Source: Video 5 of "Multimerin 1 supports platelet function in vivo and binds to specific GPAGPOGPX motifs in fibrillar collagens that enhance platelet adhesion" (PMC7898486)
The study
The authors made mice lacking multimerin 1 (Mmrn1), a large adhesive protein stored in platelets and endothelial cells, and compared their platelets with wild-type platelets in vivo and on coated surfaces.

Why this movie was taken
It is the wild-type (Mmrn1+/+) member of a pair; the companion movie shows Mmrn1-/- blood. Heparin-anticoagulated mouse whole blood is perfused through a microchannel coated with Horm collagen (equine fibrillar collagen, mostly type I), in the high shear experiments (1500 s-1). Platelets are labelled with the fluorescent dye DiOC6(3), so bright signal in the greyscale image reports labelled platelets. Single panel, inverted epifluorescence microscope with image intensifier, original magnification x20. No scale bar; flow direction and frame interval are not stated. Printed labels mark two segments: "30 s" (start of the video) and "4 min" (images at and after 4 min), so there is a jump in time between them and the exact end time is unknown.

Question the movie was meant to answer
How do wild-type platelets in flowing blood interact with a collagen surface, and how does the surface differ between the early and later segments?

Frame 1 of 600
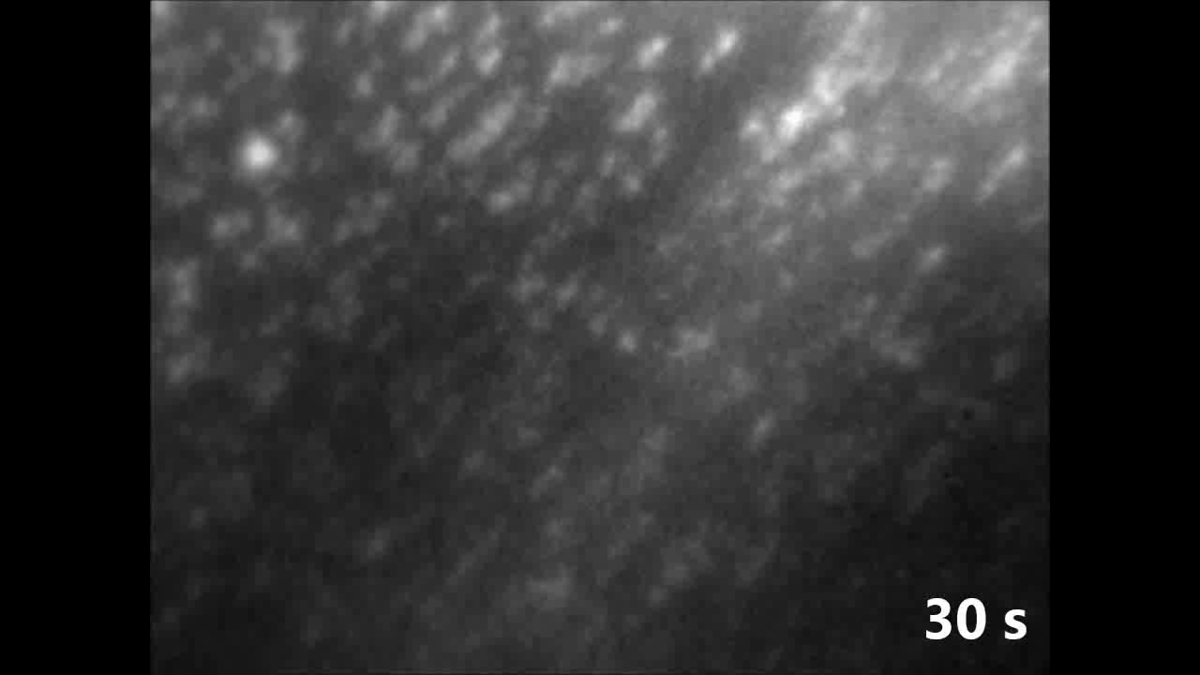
Whole mouse blood is flowing over fibrillar collagen, the matrix that platelets meet when a vessel wall is torn. Known from other work: at high shear, plasma VWF binds the collagen and platelet GPIb catches it briefly, slowing the cells. GPVI and integrin α2β1 then engage collagen, and the activated platelets hold firmly, release ADP, thromboxane and granule proteins, and recruit others through αIIbβ3 bridged by fibrinogen and VWF. Multimerin 1 is among the α-granule proteins released, and can bind both collagen and VWF; these wild-type platelets carry it, so this movie sets the baseline for the knockout. Heparin restrains thrombin and fibrin formation, so any build-up should be mainly platelet-driven.

By the 30 s label, platelets have already reached the collagen: many small DiOC6(3)-labelled spots and short clusters are scattered over the surface, with a few brighter ones that may be early aggregates. Much collagen still appears to lie between them. Many clusters stretch along one shared oblique axis, probably following flow, aligned collagen fibres or both, though moving platelets could also blur into streaks. One frame cannot separate tethered from firmly attached cells, and uneven illumination and focus prevent comparing platelet density across the field.

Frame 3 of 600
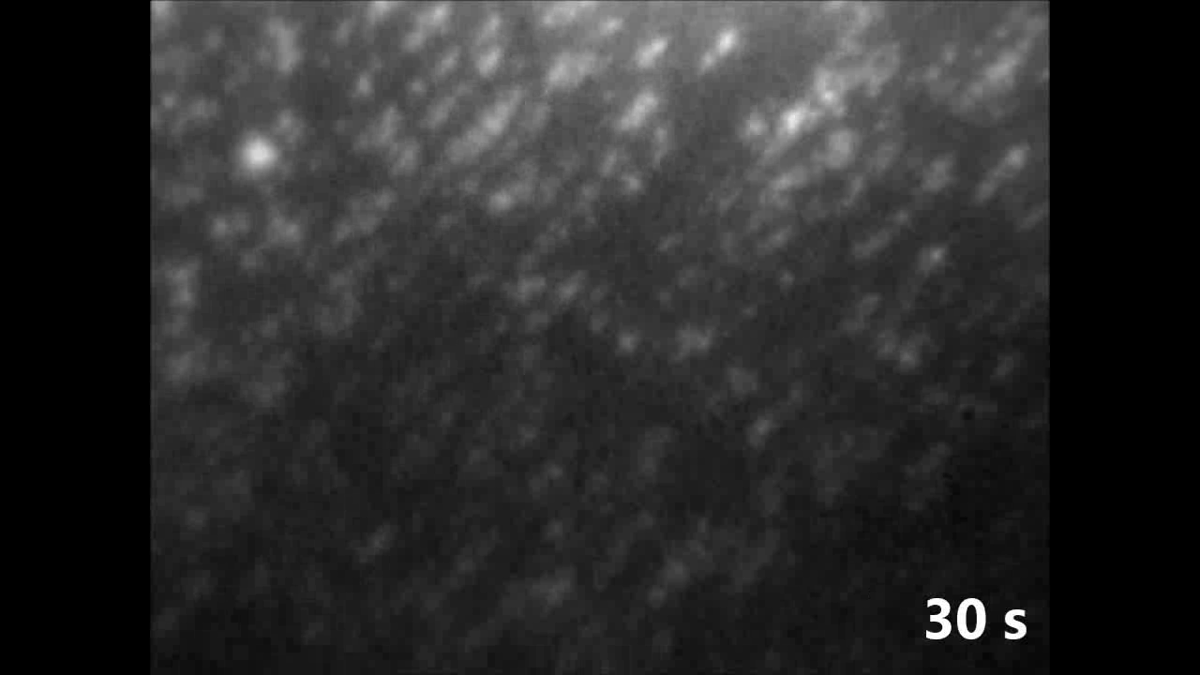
The platelets and small clusters on the collagen are holding against the flow: nearly all of the recognisable DiOC6(3)-labelled ones keep their positions and shapes across these frames. Their oblique elongation therefore looks like real arrangement on the surface, which makes the motion blur I suggested earlier unlikely for most of them. Holding still this briefly fits firm GPVI/α2β1-supported adhesion, but a slowly translocating GPIb–VWF tether could look the same.

What changes is a diffuse glow in a broad oblique band, gone by the next frame and not returning, while the clusters beneath stay put and stand out more clearly. This was probably labelled material carried past above the focal plane, perhaps a leukocyte or a loose platelet clump, since DiOC6(3) also stains leukocytes. Because the band parallels the clusters, it supports flow along that axis, without giving its direction. The dimming is therefore not platelet loss, and no new attachment is clear.

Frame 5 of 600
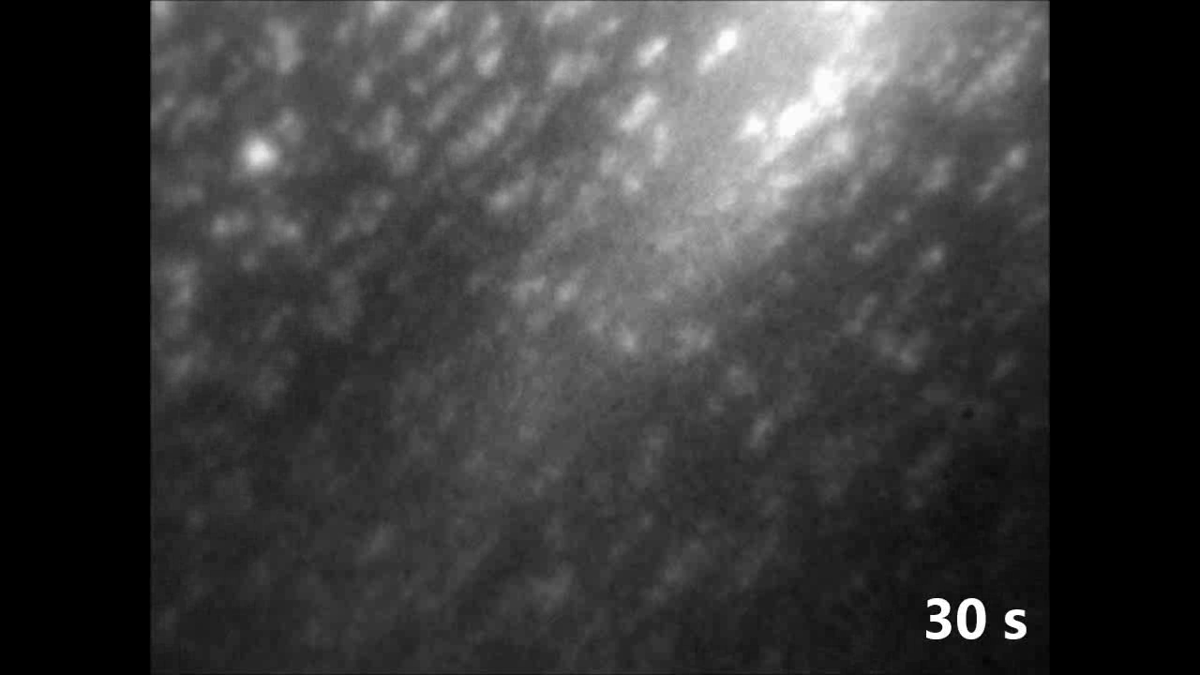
The blood is again carrying brightly labelled material over the adherent platelets, while the platelets themselves keep their grip. After almost no change, a broad diffuse glow appears within a single frame step, running along the same oblique axis as the clusters, so my earlier "not returning" holds only for those first frames.

At 1500 s⁻¹, a cell about 10 µm off the wall would travel near 15 mm/s, enough to smear across much of the field in one video-rate exposure. A DiOC6(3)-stained leukocyte or loose platelet clump passing out of focus is therefore still my best guess, and the recurrence strengthens the case for flow along this axis. A brief illumination change is less likely, because the glow is confined to a band.

The clusters beneath brighten, some to saturation, but keep their positions and outlines. That is probably added light from above rather than sudden platelet recruitment, and no attachment or detachment is clear.

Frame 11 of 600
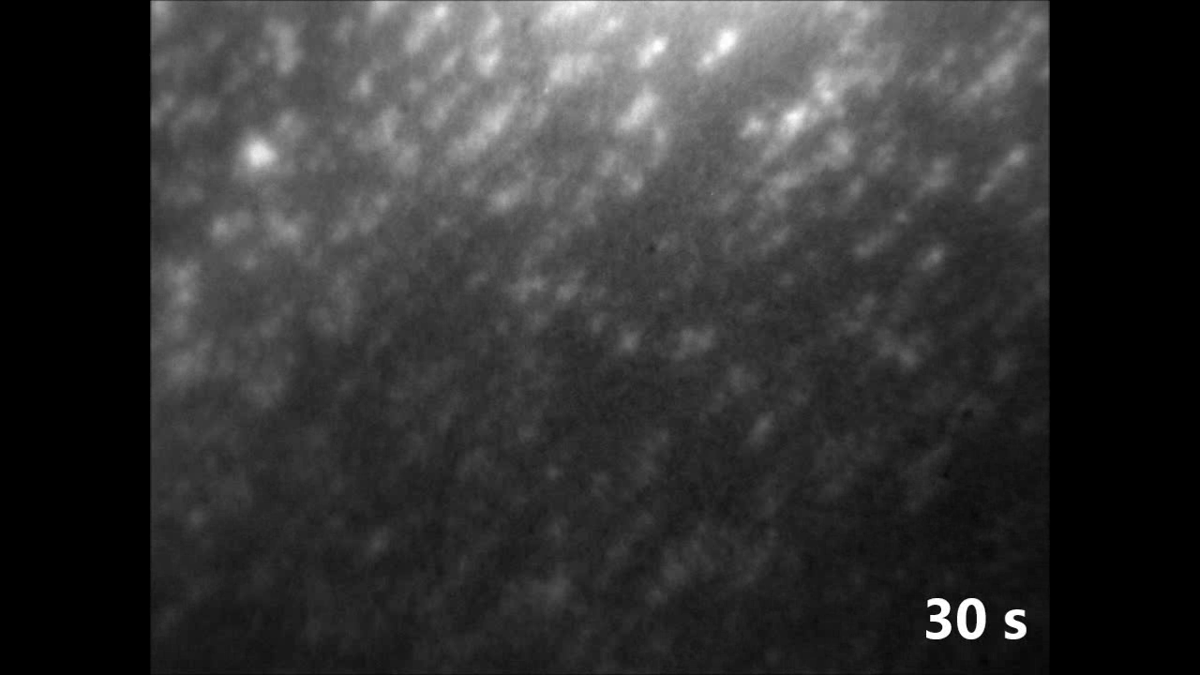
The adherent platelets are still holding while labelled material in the blood streams past above them. The glow strengthens and lengthens along the same oblique lane, drowning out the clusters beneath, then vanishes from it in one step. A fainter diffuse band now lies over a parallel lane alongside, as expected if separate leukocytes or loose platelet clumps follow neighbouring streamlines.

The clusters that had seemed to merge into one saturated mass reappear as separate spots in their former places. This supports added light from above rather than an aggregate that formed and broke off.

The video appears to show each camera image about three times, so my earlier "almost no change" between neighbouring frames was weak evidence of firm adhesion. The same platelets do persist across several distinct images, which is better evidence, though still too brief to exclude slow GPIb–VWF translocation. No clear new attachment, detachment or growth is visible.

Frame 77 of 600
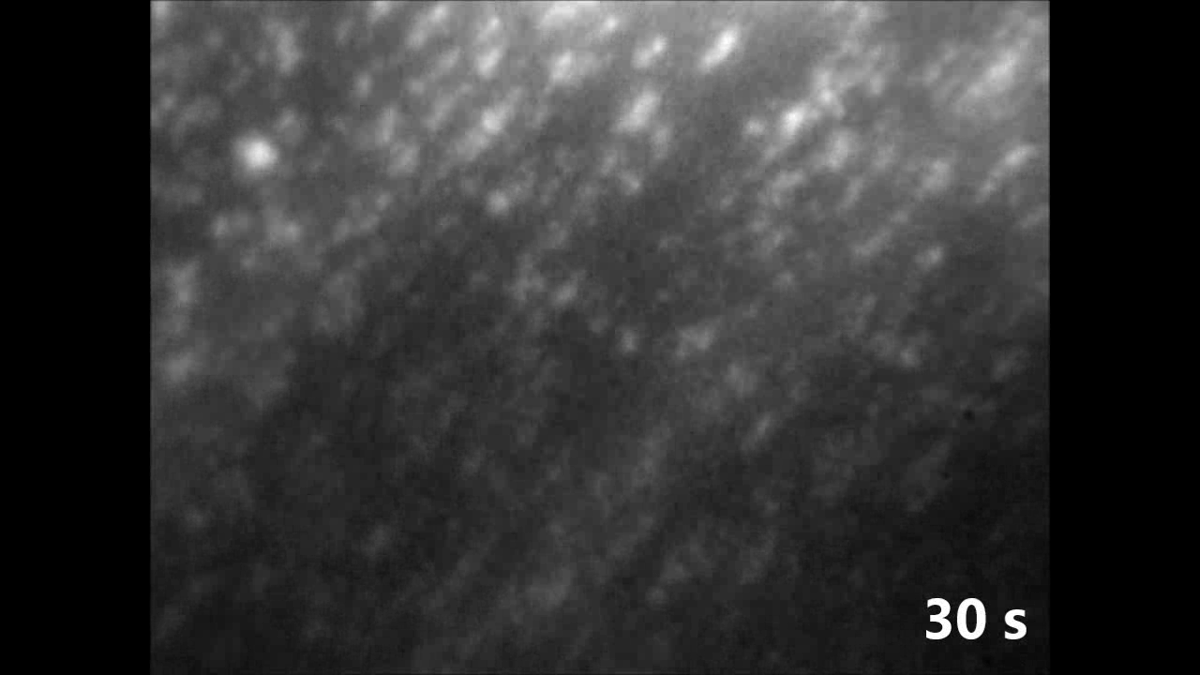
The wild-type platelet layer holds firmly and is already gaining cells. The bright clusters and most recognisable small ones keep their places and oblique outlines across roughly twenty distinct camera images, about two seconds if playback is near real time. In other work, GPIb-VWF binding supports tethering and translocation but not firm adhesion [PMC4284388], so this sustained arrest favours GPVI and integrin α2β1 (probably with αIIbβ3) holding these cells.

At a few places new platelets have probably been caught. One bright cluster near the best-lit edge gains a second peak of signal within a few images around frame 38 and keeps it, a short oblique cluster nearby brightens in a step around frame 60, and an added spot appears beside an isolated cluster at the field's side. Each gain stays after the passing haze has gone, which overlying light would not explain, and such gains clearly outnumber losses. They add to clusters already present more than they found new ones, as expected if activated platelets recruit the next. The broad oblique glow at the end leaves the clusters beneath in place, so it is probably labelled material passing above.

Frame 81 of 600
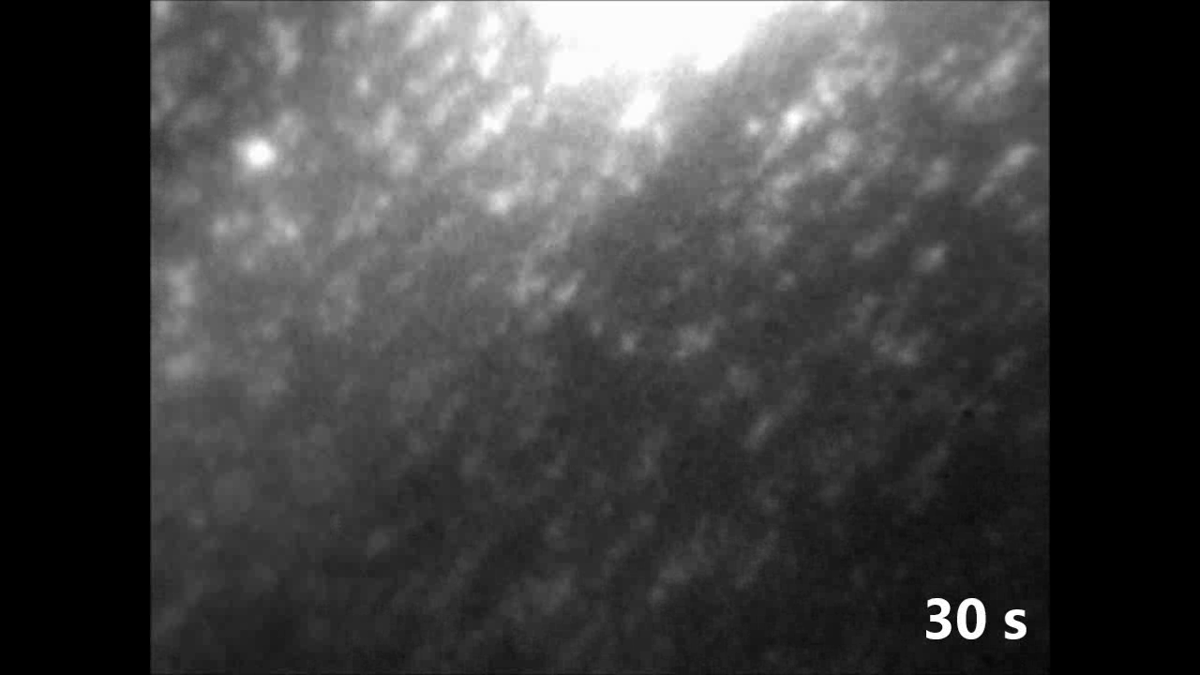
The blood carries its most strongly labelled object so far across the adherent platelets, which again hold their places. Within one new camera image, a saturating glow appears over the clusters at one edge of the field and fades into a diffuse lane along the usual oblique axis. A DiOC6(3)-rich leukocyte or platelet clump passing above remains my best guess. The compact core could also mean a slower cell close to the wall, but one image cannot show whether it is moving, rolling or arrested.

Outside the saturated core, the platelet clusters brighten but keep their outlines, so this is mostly added light. The clusters beneath the core are hidden, and their attachment cannot be judged yet.

One compact spot now stands out beside an oblique cluster near the core, where nothing comparable was visible before. It may be a newly caught platelet, but while the glow lasts it could also be a faint resident cell lit from above. The haze over the neighbouring lane clears at the same step, so small platelets looking crisper there is not evidence of capture.

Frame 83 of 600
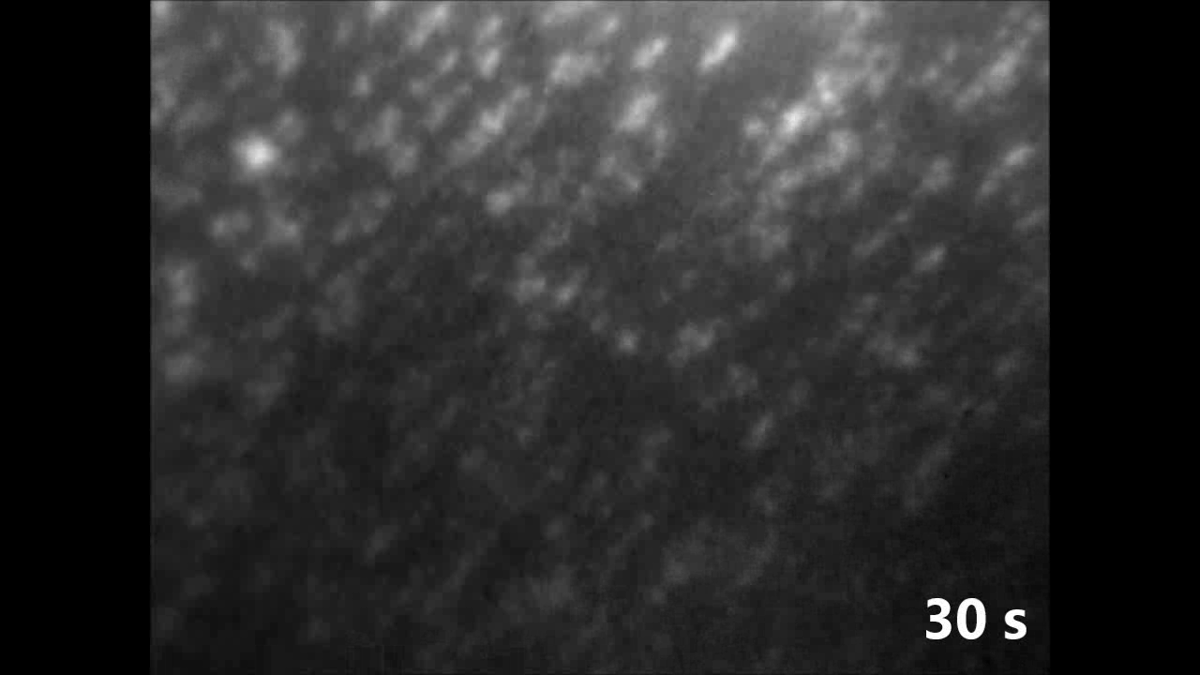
The strongly labelled object has been carried away by the blood, leaving the adherent platelets in place. Its saturating glow persists, then vanishes in one step to a new camera image, along with most of the haze in its lane. That rules out a cell arrested there and argues against slow rolling, although one just crossing the field edge could also disappear. A DiOC6(3)-rich leukocyte or loose platelet clump in the stream still fits best, with its identity unresolved.

Where the core had hidden the surface, several separate oblique platelet clusters are now visible, so the passing object did not strip that patch bare. Clusters just outside it keep their positions and outlines while dimming, as expected from loss of added light.

The compact spot that stood out beside one oblique cluster is still there without the glow. It is therefore probably a platelet newly held on the surface, at one end of a cluster already attached. Whether it is tethered or firmly arrested cannot be told from so short an interval.

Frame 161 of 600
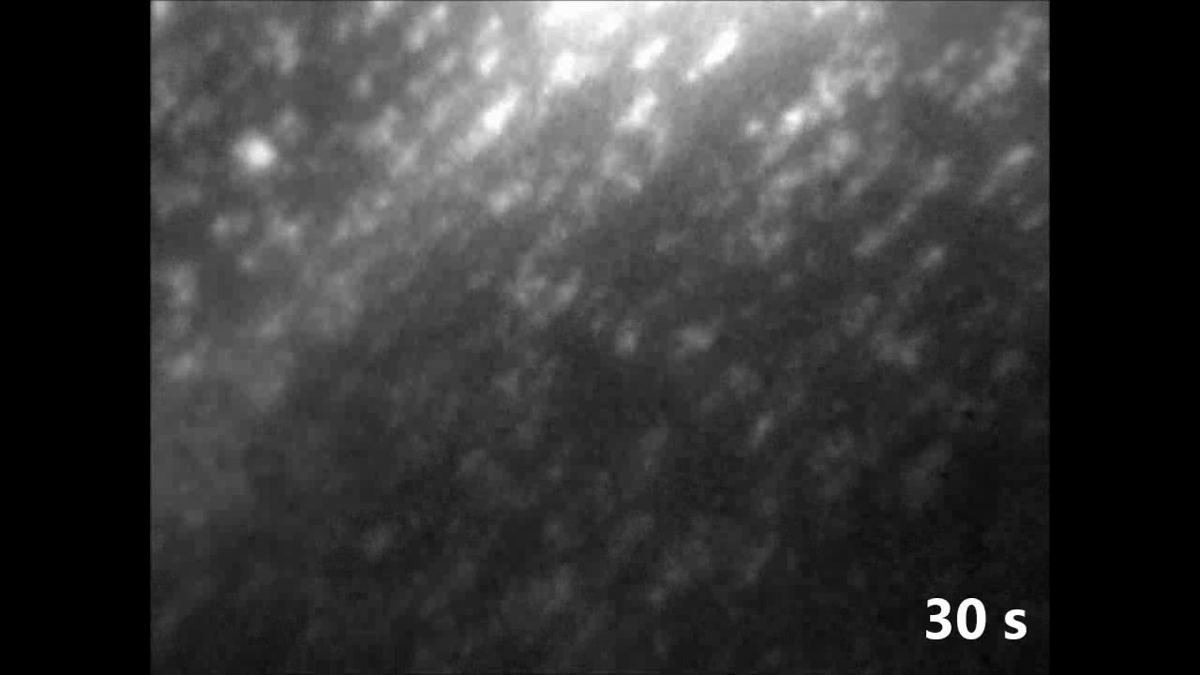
The wild-type layer now shows platelets being caught, creeping and then locking. The compact spot that appeared beside a cluster slides about one spot-width along the shared axis over roughly a second, if playback is near real time, and settles against that cluster. Near frame 134 another compact spot appears at the tail of a bright elongated cluster, creeps away from it in the same direction for under a second and stops. Creep followed by arrest is what GPIb-VWF translocation giving way to GPVI- and integrin-supported adhesion would produce, though the movie does not show the receptors. Both spots move away from the best-lit edge of the field, so flow probably runs that way and the shared axis is its axis.

The clusters already present keep their places across these 26 or so camera images, so firm arrest remains the rule. Several others brighten or gain a spot in steps that last, and few lose signal, so the surface is slowly accumulating platelets. A pair of spots in the dim region opens into a looser, ring-like group, which changing haze could partly explain.

The strong glow at the end spans the field along the usual axis without moving the clusters, so it again suggests labelled material passing above.

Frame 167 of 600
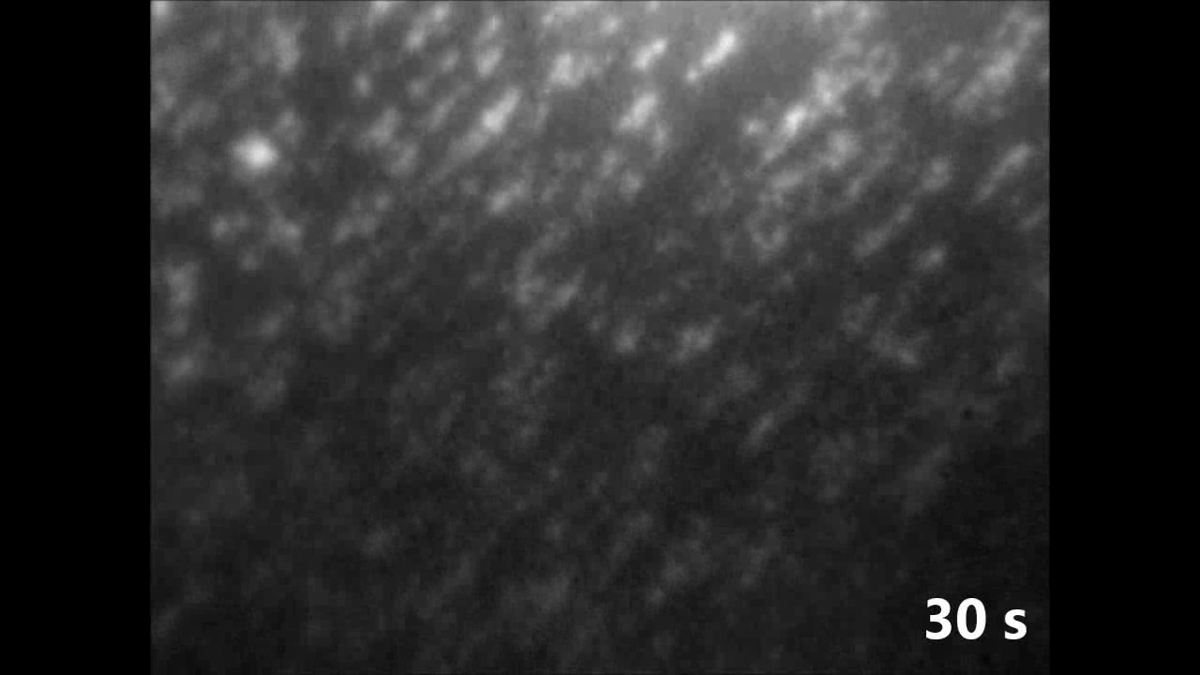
The adherent platelets keep their hold on the collagen as the labelled material above them is swept on. The glow disappears in one step to a new camera image and stays gone, while most clusters beneath dim but keep their places and outlines, as expected from loss of overlying light. One bright oblique cluster stays brighter than it was before the glow, so it has probably gained a platelet. The spot newly caught at the tail of a neighbouring cluster also holds. The interval itself has only about three distinct images, so it adds little to the case for firm GPVI- and integrin-supported arrest.

The loose, ring-like group now looks like an open arc with an arm along the shared axis, and a short bar in the dimmer region looks fainter and longer. Both differ within a single image step. Platelets brushing past or shifting on weak contacts could do this, but so could haze and image noise, so I do not read these two as spreading or rearrangement.

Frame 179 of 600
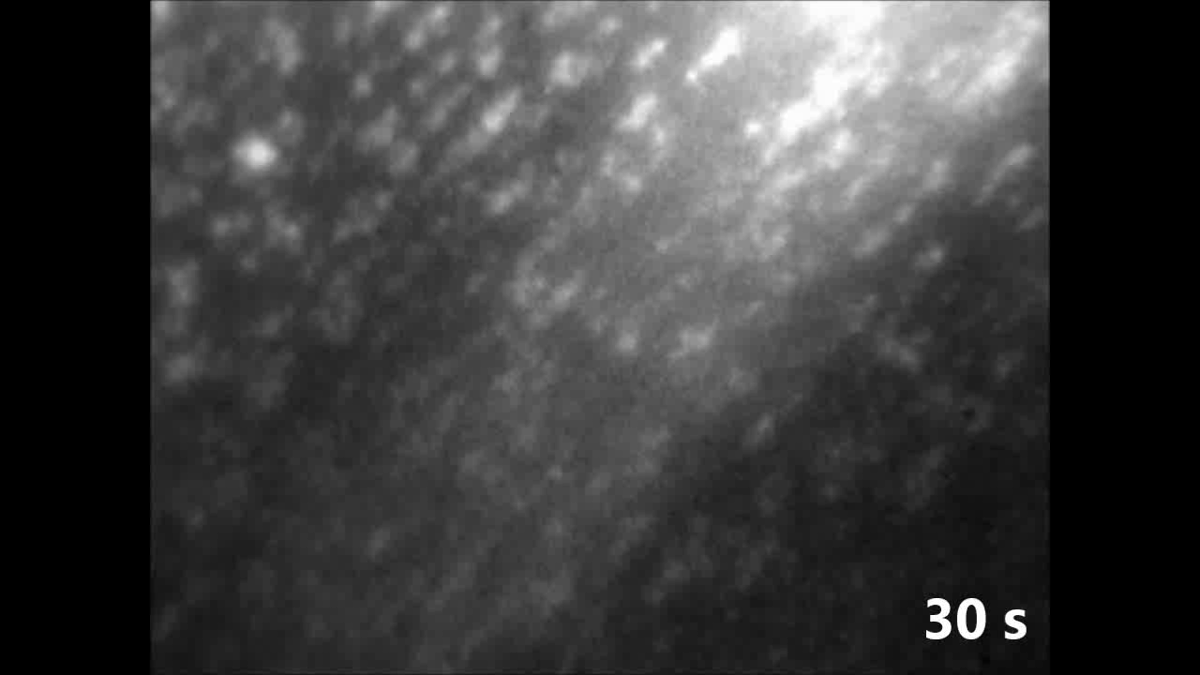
The blood sends two successive pulses of labelled material over an otherwise unchanged layer of arrested platelets. After a quiet stretch, a saturating glow appears over the clusters at one field edge. One camera image later it is gone from there, and a longer band lies over the neighbouring oblique lane, reaching nearly across the field. In laminar flow a single cell should not jump sideways between streamlines, so these are probably two separate leukocytes or loose platelet clumps. Their close succession could be chance or clustering in the stream.

The platelets beneath keep their places and outlines, though those under the brightest part of the glow merge into saturation and cannot be judged individually. The short bar in the dim region, which I described as fainter and longer, is compact again, and a small ring-shaped group blurs and re-forms between images. Both favour image noise and haze over spreading or shifting contacts. No lasting recruitment, loss or thrombus growth is visible.

